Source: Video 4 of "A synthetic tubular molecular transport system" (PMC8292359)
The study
The authors build hollow filaments from DNA origami. Tube subunits ("barrels", about 64 nm long) are joined into long filaments, some loaded with a rod-shaped DNA "piston" about 40 nm long, and the ends are closed with caps. The piston starts attached to a docking site inside the tube; DNA "invader" strands are added to detach it. There are no cells; filaments are fixed to a coated glass surface by biotin-neutravidin.

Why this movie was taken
To observe a single piston in its filament after the release treatment, by TIRF microscopy and without an applied electric field. Two channels are merged in one panel: red is Cyanine-5 on the barrels (the filament), green is Cyanine-3 on the piston. Each camera pixel is 104 nm; in this file camera pixels appear enlarged as blocks. The movie is described as real-time; the methods give 10 frames per second. The temperature of this recording is not stated (20-35 °C across the study).

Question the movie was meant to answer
Where is the piston relative to its filament over time, and does its position change after the release treatment?

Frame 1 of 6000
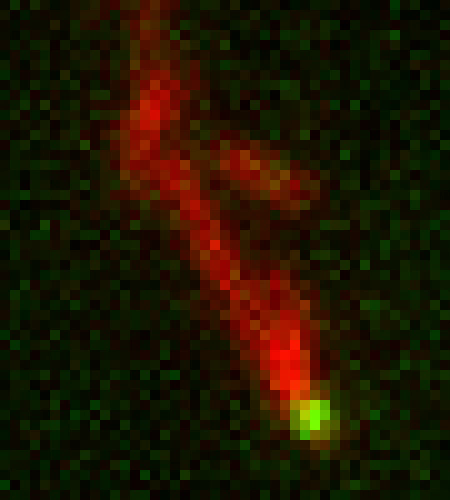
The system is a synthetic one-dimensional track: DNA-origami barrels, each about 64 nm long, are joined end to end into a hollow filament enclosing a DNA rod, the piston. Base pairing holds the piston at a docking site until invader strands displace those strands. A freed piston has no motor or fuel, so with no field applied, thermal collisions alone should drive it back and forth, while the tube wall confines it to the axis and the caps should keep it from escaping. The recording tests whether this piston moves after release treatment, and how far.

At the start, the piston sits at one end of the filament: its Cyanine-3 signal is a single compact spot at the tip of the Cyanine-5-labelled barrels. The straight stretch behind it runs roughly 3 µm, or about 50 barrels, to a kink where the filament bends or meets another. The brighter barrel signal near the piston probably comes from overlapping filaments, and a short separate piece lies alongside. The spot spans a few hundred nanometres because diffraction blurs the 40 nm rod, so the piston stayed near the tip during this exposure. One frame cannot distinguish a piston still docked, one stuck there, or a free one momentarily visiting the end.

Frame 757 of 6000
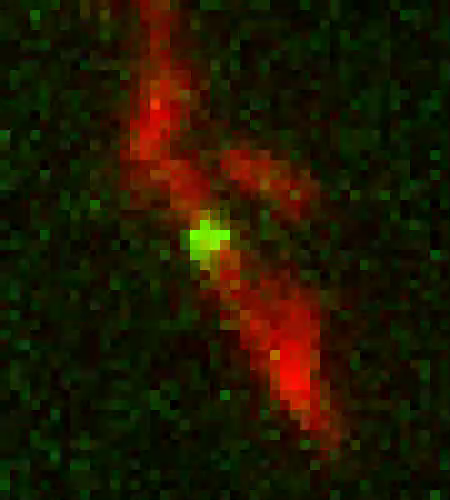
The piston leaves the tip after about 8 s and then diffuses inside its tube, which rules out permanent docking or sticking. It stays within 0.2 µm of its tipmost position for the first 7 s, is about 0.5 µm inside at 8 s and 1.2 µm inside a second later. The wait could be the last docking strands giving way or an ordinary pause, since nothing here reports strand release.

For most of the interval it keeps returning to one neighbourhood, 1.0-1.3 µm from the tip. Two excursions interrupt this: at 29 s it reaches 2.7 µm and is back at 1.3 µm one second later, and from 35 to 38 s it rests 0.5 µm from the tip. Only in the last two seconds does it move inward again, to about 2.2 µm, more than 30 barrels from its start. The barrels stay put, and such reversals fit thermal motion better than a steady force. The rests suggest that parts of the tube hold it briefly.

A new image appears only about once per second, so faster motion is unseen. Steps between images average about 0.3 µm, giving roughly 0.04 µm²/s. A 40 nm rod free in water would diffuse far faster, so wall drag or brief strand contacts probably slow it.

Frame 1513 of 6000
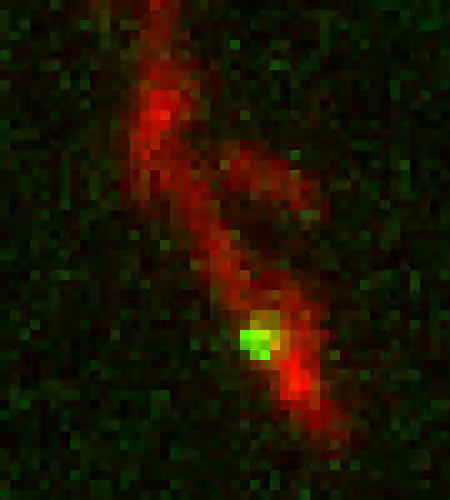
The piston runs to the kink end of its track and is held there for about 10 s, the first hold too still for free diffusion. From 81 to 91 s eleven successive images place it within about 0.02 µm of one spot, 2.9 µm from the tip and roughly 0.2 µm short of the kink. A cap alone would reflect a freely diffusing piston, which would still wander by a few tenths of a micrometre each second, so strand contacts, a jammed joint or another attractive feature probably holds it. The hold is reversible: it leaves within a second or two and returns tipward.

It then lingers near 1.5 µm from the tip from about 98 to 106 s, drops to 1.1 µm, climbs to 2.7 µm by 114 s, and briefly touches the same innermost place again at 137-138 s. It ends about 1.0 µm from the tip, some 1.2 µm tipward of where it began, on the same line of barrels.

Several reversals fall in mid-filament, so the piston need not meet an end to turn, and its steps of up to 1 µm per second cross many barrel joints. Successive images give about 0.06 µm²/s. Both deepest visits stop at one position, which makes a boundary near the kink plausible.

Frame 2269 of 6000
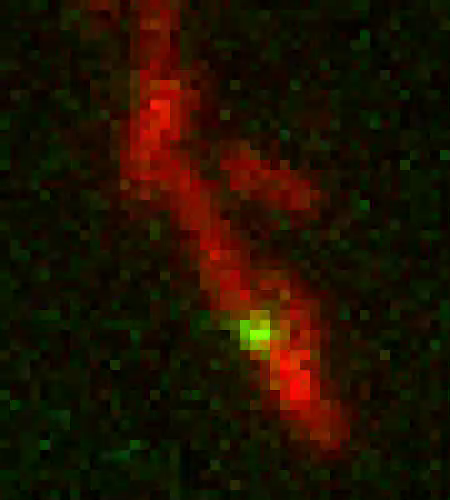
The piston visits the tip twice and leaves it each time, so the end of the filament holds it only for seconds. From mid-filament it works tipward and lies within 0.3 µm of its tipmost position from about 176 to 179 s. It then climbs to 2.2 µm by 187 s, drops back and stays near 1.0-1.15 µm from about 191 to 197 s, a neighbourhood where it has spent much time before. It climbs again to 2.6 µm at 205-206 s, returns to the tip and stays there from about 217 to 222 s, most images falling within 0.1 µm of one another. It ends about 1.0 µm from the tip.

The tip rests, spread over less than 0.1 µm in several successive images, are too still for free diffusion, so brief binding at or near the cap is likely. Neither becomes lasting redocking.

The net shift is close to zero despite excursions spanning nearly the whole straight tube. Steps between successive images give about 0.05 µm²/s, with no sign of drift, as expected for unbiased thermal motion interrupted by short holds.

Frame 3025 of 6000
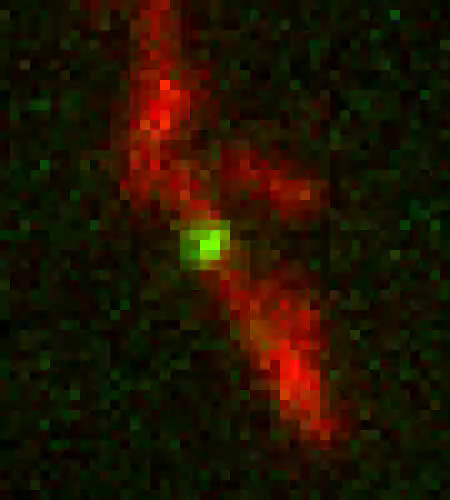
The piston leaves the place about 1.1 µm from the tip after lingering there for some 10 s, so that hold too is reversible. It moves inward to 2.6 µm by about 243 s and roams between 1.1 and 2.7 µm until around 275 s. It then slides to the tip, where it lies within about 0.06 µm of one position from 288 to 292 s. This is its third visit there since leaving the tip, and it again escapes. Near 300 s it covers about 1.1 µm between two images one second apart, and ends 2.2 µm inside.

A second, much fainter Cyanine-3 spot is now present on the filament, about 1.1 µm from the tip where the piston had been lingering. Nothing was visible there at 220 s; the spot is first uncovered when the piston moves away at about 241 s and remains whenever the piston is elsewhere. It does not move, so it is not a second mobile piston. A labelled strand left behind by the piston, or one adsorbed from solution, could produce it, but the movie cannot tell which.

Successive images give about 0.06 µm²/s, and the long steps need no driving force.

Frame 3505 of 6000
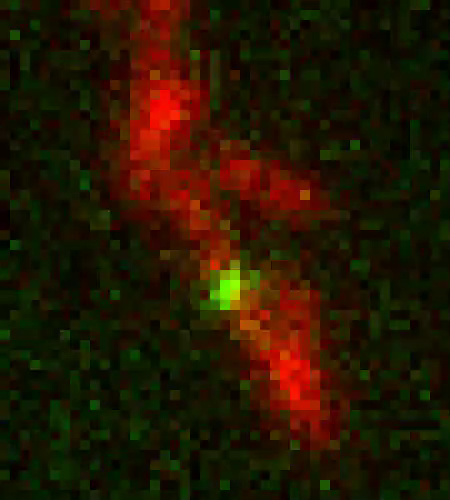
The piston crosses almost the whole straight tube within about 11 s, again without a lasting stop at either end. It first slides tipward by about 1.5 µm in 5 s, then stays mostly 1.0-1.15 µm from the tip until about 320 s. It reaches the tip at 322 s and remains there for about 7 s, five of the seven images falling within 0.1 µm. After 328 s it moves back inward, is 1.1 µm inside within 2 s, and reaches 2.5 µm by 339 s. It turns there and ends about 1.7 µm from the tip.

The inner turn falls roughly half a micrometre short of the kink and about 0.3 µm short of the deepest place it has occupied, so this reversal happens in open tube and says nothing about a cap. The tip holds the piston for seconds and lets go, which looks like weak, reversible binding.

Steps between successive images give about 0.06 µm²/s, in line with earlier intervals. The faint Cyanine-3 spot 1.1 µm from the tip is still in place while the piston sits at the tip, so it is a fixed source rather than an afterimage of the piston.

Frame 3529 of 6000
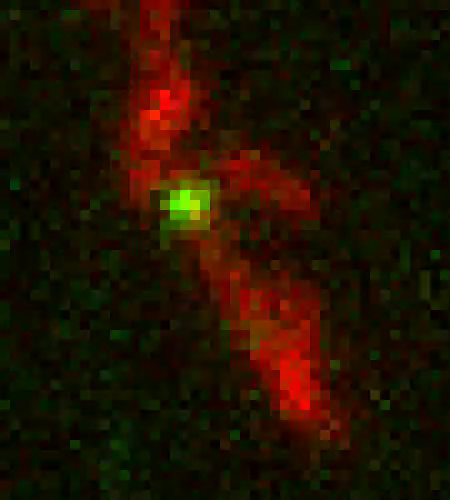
The piston runs back toward the kink, covering about 0.95 µm (some 15 barrels) over three successive images, roughly one second apart. The steps shrink from about 0.55 to 0.35 to 0.1 µm. It ends about 2.65 µm from the tip, still some 0.25 µm short of the innermost place where it was held before. The barrels stay in place.

Thermal diffusion can produce such a run without a motor. The three steps give about 0.07 µm²/s, close to the value from successive images over the preceding minutes. Estimates made over 8-13 s come out lower because in that time the piston explores much of its 3 µm stretch, so confinement limits how far it appears to move.

The slowdown happens in open tube before the known inner limit, so it is no evidence for a closed end. Brief contacts with the wall or simple chance would both produce it.

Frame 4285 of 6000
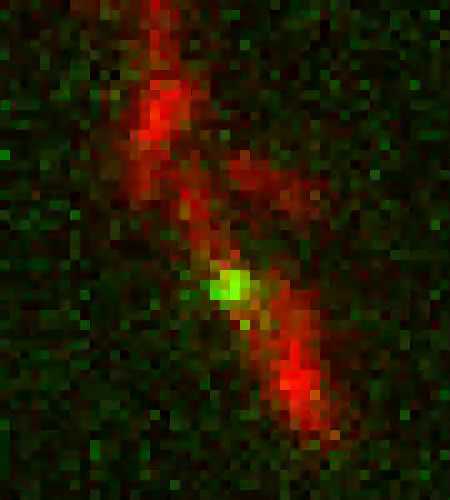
The piston visits both ends of its track, and each holds it for only seconds. After wandering between about 1.7 and 2.7 µm from the tip, it moves to the innermost place and stays there from 368 to 374 s, seven images lying within about 0.05 µm, again 2.9 µm from the tip and just short of the kink. This is the third time it has stopped at exactly this depth and gone no further, which strengthens the case for a boundary there. The long stillness adds that something at that place also grips the piston.

It then slides tipward by about 1.8 µm within some 3 s, lingers around 1.0-1.3 µm, and reaches the tip at 395-396 s. It comes off by about 0.7 µm, touches the tip again near 400 s, and is 2.0 µm inside by 403 s. It ends about 1.7 µm from the tip.

Steps between successive images give about 0.07 µm²/s, so mobility between holds is no lower than before. The motion shows no lasting direction.

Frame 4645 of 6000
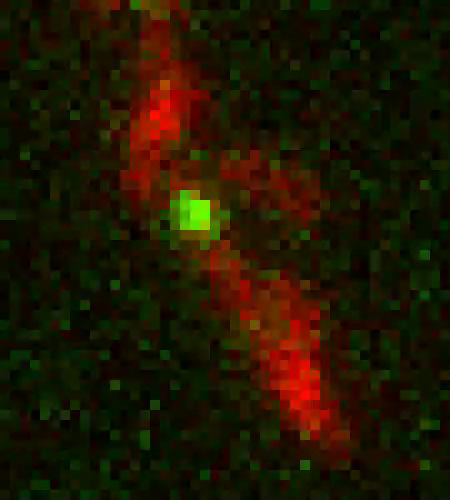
The piston keeps hopping through the middle and inner part of its tube, at the same mobility as before. It dips to 1.1 µm from the tip at 430 s, then stays mostly 1.7-1.9 µm inside from about 432 to 437 s. After that it makes repeated trips: between 1.4 and 2.6 µm around 440-447 s, up to 2.65 µm at 454 and 459 s, and back to 1.8 µm within the next second. It ends 2.5 µm from the tip, about 0.6 µm short of the kink.

Steps between successive images give about 0.07 µm²/s and several exceed half a micrometre, so drag has not increased. The net inward shift of about 0.85 µm is the balance of many moves in both directions rather than a drift.

The stay near 1.8 µm resembles earlier pauses at other places. Brief strand contacts or catches at joints would explain why a piston that can cross a micrometre in a second also lingers, though a single stay of a few seconds could still be chance.

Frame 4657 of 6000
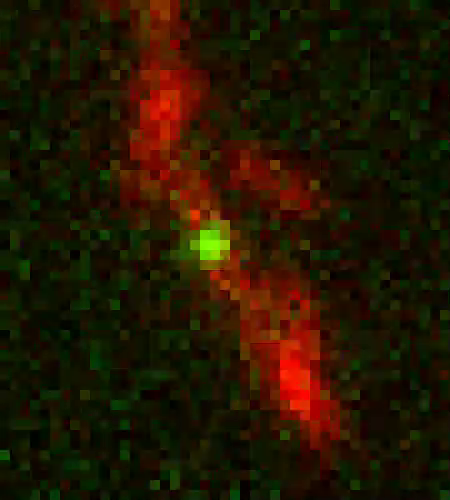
The piston hops about 0.35 µm, more than five barrel lengths, back toward the tip between two successive images and then lies within about 0.05 µm of its new place in the next. The barrels stay put, and the turn falls short of the kink, so no cap is needed to explain it.

Images come about one second apart, so the hop may have been much faster than the images can show. The two places, roughly 2.5 and 2.2 µm from the tip, are ones where the piston has stopped repeatedly. A hop followed by near-rest is what intermittent motion would give, with the piston gliding between brief strand contacts or catches at joints. Two steps alone cannot separate this from ordinary diffusion, and the piston could have wandered and returned between images.

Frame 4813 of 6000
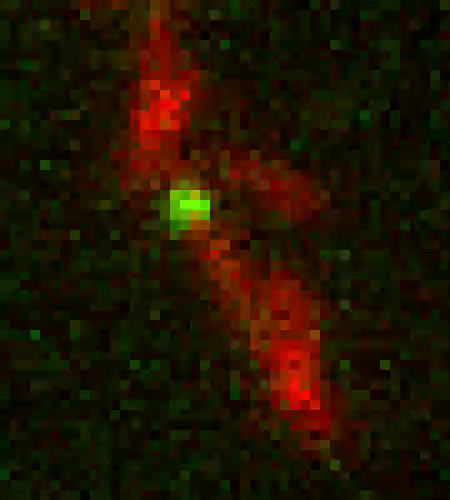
The piston moves between two favoured neighbourhoods, about 2.2 and 2.5-2.6 µm from the tip, and leaves them for fast excursions, so neither holds it firmly. It goes from 2.2 to 2.6 µm within about 2 s, stays at 2.4-2.5 µm for three images, and returns to 2.2 µm. At 474 s it drops to 1.65 µm and is back at 2.2 µm one second later. At 477 s it is 1.35 µm from the tip, and one second after that it is at 2.6 µm, a step of about 1.25 µm or some 20 barrels. It ends near 2.6 µm, about half a micrometre short of the kink.

Repeated returns to the same two places, about 0.4 µm (six barrels) apart, would follow if joints or strand contacts at certain barrels briefly held the piston. That remains a guess in so short an interval. The inner place is not a closed end, since the piston has gone closer to the kink.

Successive images give about 0.1 µm²/s, the highest of any comparable interval so far, dominated by the excursions, with no steady drift.

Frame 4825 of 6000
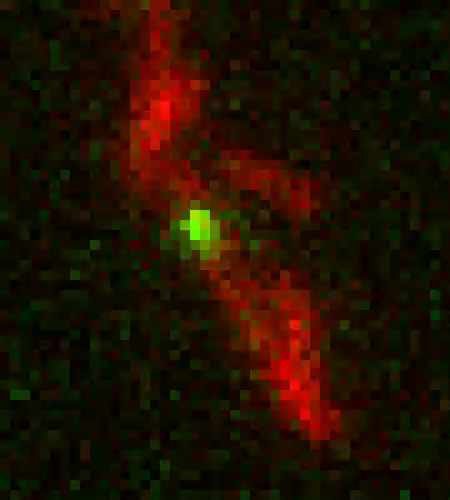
The piston takes a short step back toward the tip, covering about 0.25 µm (some four barrels) between two successive images roughly a second apart. The barrels stay put, so the piston has slid along its tube, as a thermally driven rod with no motor would. It now lies about 0.7 µm short of the kink, between the two neighbourhoods it favoured before.

One intermediate position is compatible with closely spaced weak contacts or with plain diffusion, and does not decide between them. No rest can be inferred here, because the file shows the same image again over the second part of this interval. One step also says nothing about a direction.

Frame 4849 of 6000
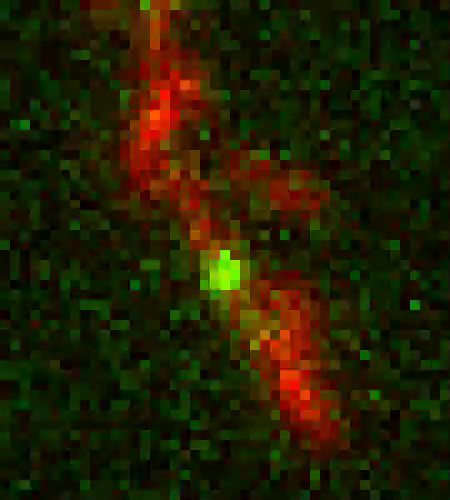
The piston reverses twice in mid-filament and ends with a longer tipward step. Over three successive images, about one second apart, it slides 0.25 µm tipward, returns 0.3 µm to almost where it was, then moves 0.6 µm (about ten barrels) tipward. It ends about 1.8 µm from the tip, roughly 1.3 µm short of the kink, while the barrels stay in place.

Such back-and-forth without a cap nearby is what thermal diffusion produces. The last step carries the piston beyond both neighbourhoods it had just favoured, so any contacts there were at most transient holds. Its new position is close to another place where it lingered earlier, around 432-437 s.

The three steps give about 0.1 µm²/s, somewhat above the 0.06-0.07 µm²/s typical of longer intervals but within the scatter expected of so few steps.

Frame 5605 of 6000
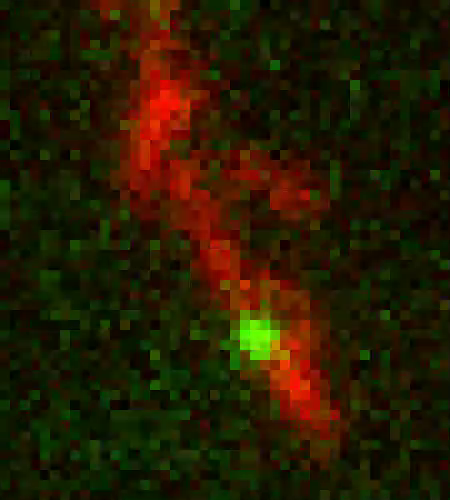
The piston first roams the inner half of its tube and then shifts to the place about 1.1 µm from the tip, with one fast round trip in between. Until about 538 s it moves constantly between 1.4 and 2.65 µm, stopping repeatedly near 1.8, 2.2 and 2.5 µm. It then drops to 0.7 µm at 540 s and stays at about 1.0-1.25 µm until 548 s. Within 3 s it climbs to 2.5 µm, and 2 s later it is back at 1.1 µm, where it remains to the end, around 560 s. The net shift is about 0.75 µm tipward, with the barrels still fixed.

The return to 1.1 µm is striking because the piston has lingered there many times before. Repeated stops at the same few positions, minutes apart, are hard to explain by uniform diffusion and favour weak holding sites along the tube. Every hold is reversible.

Steps between successive images give about 0.07 µm²/s, so the piston is not slower than before. The motion is better described as quick moves between short stays than as a change in mobility.

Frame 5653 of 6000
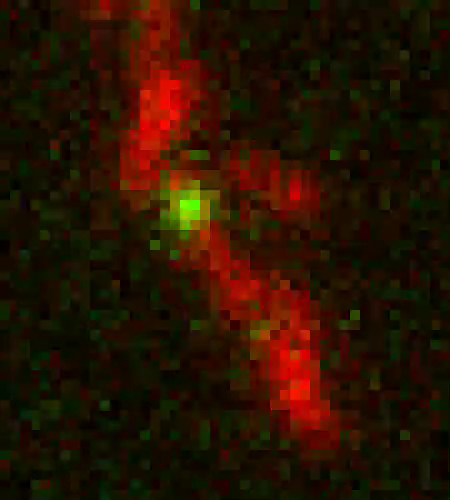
The piston leaves its stay near 1.1 µm and glides about 1.2 µm (roughly 19 barrels) toward the kink between two successive images, about one second apart. Before this it had shifted only about 0.15 µm over two images. Afterwards it creeps another 0.2 µm inward and ends about 2.6 µm from the tip, half a micrometre short of the kink. The barrels stay put.

Alone, the glide corresponds to about 0.7 µm²/s, ten times the average from successive images. Jumps of this size have occurred before, and together with the quiet stays on either side they fit stop-and-go motion: fast sliding between brief holds, probably strand contacts or catches at joints. The true speed may be higher, because images a second apart do not show the glide itself.

The stop lies about 0.3 µm short of the innermost place the piston has occupied, so it needs no cap or obstruction. The faint Cyanine-3 spot near 1.1 µm from the tip is uncovered again, confirming that it stays behind when the piston leaves.

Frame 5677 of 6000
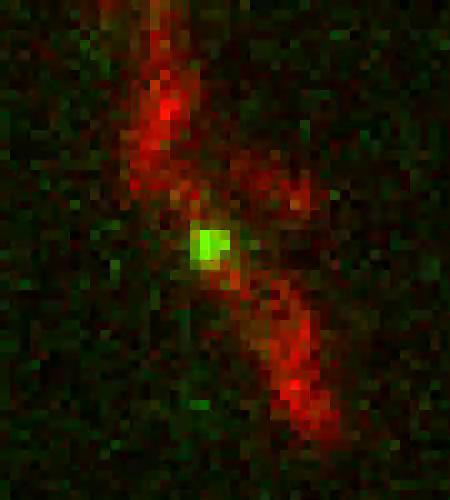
The piston slides about 0.45 µm (seven barrels) back toward the tip between two successive images, so its stop half a micrometre short of the kink did not capture it. It then shifts about 0.1 µm further tipward and as far back in the next two images, and ends about 2.2 µm from the tip, roughly 0.9 µm short of the kink. The barrels remain fixed.

A quick slide followed by near-rest again fits stop-and-go motion, and it ends near one of the places the piston has favoured before. The evidence is modest: the three steps average about 0.04 µm²/s, and ordinary diffusion gives rests this short fairly often. The pause in open filament needs no closed end.

The faint Cyanine-3 spot 1.1 µm from the tip remains in place although the piston has not been seen to return there.

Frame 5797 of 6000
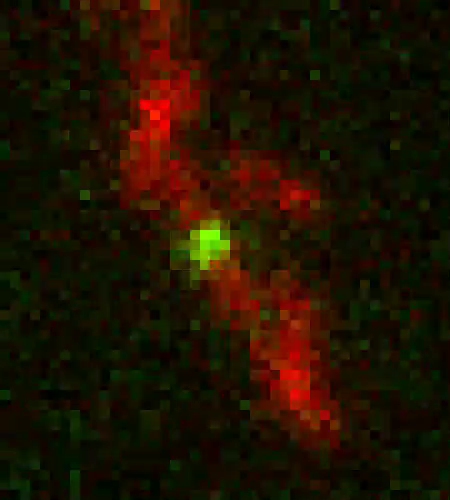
The piston jiggles back and forth within about 0.6 µm (some nine barrels) of tube and ends almost exactly where it began, roughly 0.9 µm short of the kink. Over twelve steps about a second apart it moves between 2.05 and 2.65 µm from the tip, reversing often and taking single steps of up to 0.5 µm, while the barrels stay put. It is therefore neither docked nor stuck, and nothing steadily pushes it. Its deepest point lies nearly half a micrometre short of the kink, so it turns without meeting the supposed end.

Eight of the thirteen images fall close to 2.2 or 2.5-2.6 µm, the two places it has favoured before, so the motion looks more like hopping between neighbouring holds than smooth wandering. Successive images give about 0.04 µm²/s, somewhat below most intervals. Free diffusion at that rate would typically carry it about a micrometre in 12 s, so staying within 0.6 µm suggests weak local holding, though chance remains possible.

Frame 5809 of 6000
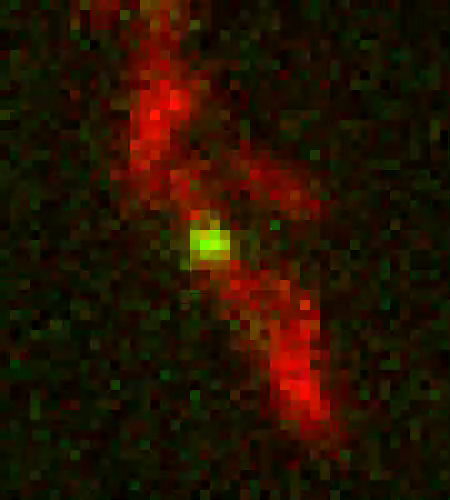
The piston is at rest in this interval, which amounts to one step between successive images about a second apart: it stays within about 0.05 µm, less than one barrel length, still roughly 0.9 µm short of the kink, and the barrels have not moved. The background noise has changed, so this is a genuine second image.

Diffusion at 0.06 µm²/s would typically shift the piston by about 0.35 µm in this time, yet would leave it this close to its start in roughly one case in nine. The rest fits a brief strand contact or a catch at a joint, but one step cannot exclude chance. The piston has stopped at this place before and left each time, so this is no evidence of redocking, and mid-filament rest requires no cap.

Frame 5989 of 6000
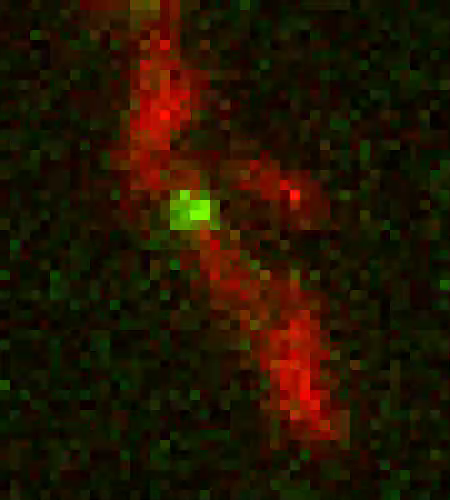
The piston leaves its rest at once and ends the recording still hopping, so neither the earlier pause nor a new one is redocking. It moves about 0.5 µm tipward within a second, lingers at 1.7-1.8 µm from the tip, dips to 1.4 µm at 586 s, and is at 2.5 µm two seconds later. From about 588 to 594 s seven images lie within 0.15 µm of one another, 2.45-2.6 µm from the tip. In the last 5 s it then jumps tipward to about 2.2 µm and back, twice, and finishes near 2.6 µm, about half a micrometre short of the kink.

The cluster near 2.5 µm followed by exact returns to 2.2 µm fits brief holds at favoured places, probably strand contacts or tight joints, joined by fast slides. The inner place is not a cap, since the piston has gone deeper.

Successive images give about 0.05 µm²/s, with no sustained drift: the piston is released and still mobile at the end.

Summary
DNA-origami barrels form a hollow track that confines a DNA rod, the piston. Invader strands should detach it from its docking site, leaving thermal collisions to move it along the axis with no motor, fuel or field. The piston stays at the filament tip for about 8 s, then moves inside and wanders back and forth over a straight stretch of 2.9 µm while the barrels stay fixed. It revisits the tip five times, at about 176, 217, 288, 322 and 395-400 s, each time for seconds only. It stops at the same innermost place, just short of the kink, at 81-91, 137 and 368-374 s, and is never seen beyond it. After about 400 s neither extreme is visited again. Between these it stays repeatedly at a few positions, above all 1.1 µm from the tip, and crosses up to 1.4 µm from one image to the next. Inward and tipward steps are equally frequent, as expected for thermal motion with brief holds. Times assume real-time playback at ten frames per second. Each image is repeated for about ten frames, so motion faster than about a second is not resolved.

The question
The piston stays on the axis of its filament, and its position changes repeatedly after the release treatment. It is at the tip in frame 1, mid-filament in frame 3505, further inward in frame 4657 and about half a micrometre short of the kink in frames 5653 and 5989. The last two positions nearly coincide, although the piston travelled between them. The movie answers clearly for location and mobility, but only partly for release. The first 8 s at the tip could be residual docking or an ordinary pause, and there is no untreated filament or pre-treatment record, so the invaders' role is inferred. One piston also cannot represent the population.

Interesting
First, the piston favours certain places, about 1.1, 1.5, 1.8, 2.2, 2.5 and 2.9 µm from the tip, with almost empty gaps between some of them. The same pattern appears in both halves of the recording and not in simulated uniform diffusion. Strand contacts or imperfect joints probably hold it briefly. Another filament of the study, in a movie without repeated images, shows spots smeared or split within single images, which fits fast hops between stops. Confidence is fairly high for the sites and low for their cause. The spacing of roughly 0.36 µm, five or six barrels, deserves a test on other filaments and with altered joints, temperature or salt.

Second, mobility does not change much. Steps between successive images give about 0.06 µm²/s; the apparent value falls to 0.03 over 13 s because the tube confines the piston. The 10 s hold just short of the kink, within 0.02 µm, is too still for a purely reflecting wall, so a boundary there probably also grips the piston. Super-resolution or electron microscopy of the same filament, or driving the piston with a field, could show whether it is a cap, a bent joint or a crossing of separate filaments.

Third, a faint, fixed Cyanine-3 spot appears about 1.1 µm from the tip between 220 and 241 s and remains to the end. It may be a labelled strand shed by the piston at its favourite stop, or one adsorbed from solution. Confidence is low; bleaching-step counts of the piston before and after would help.

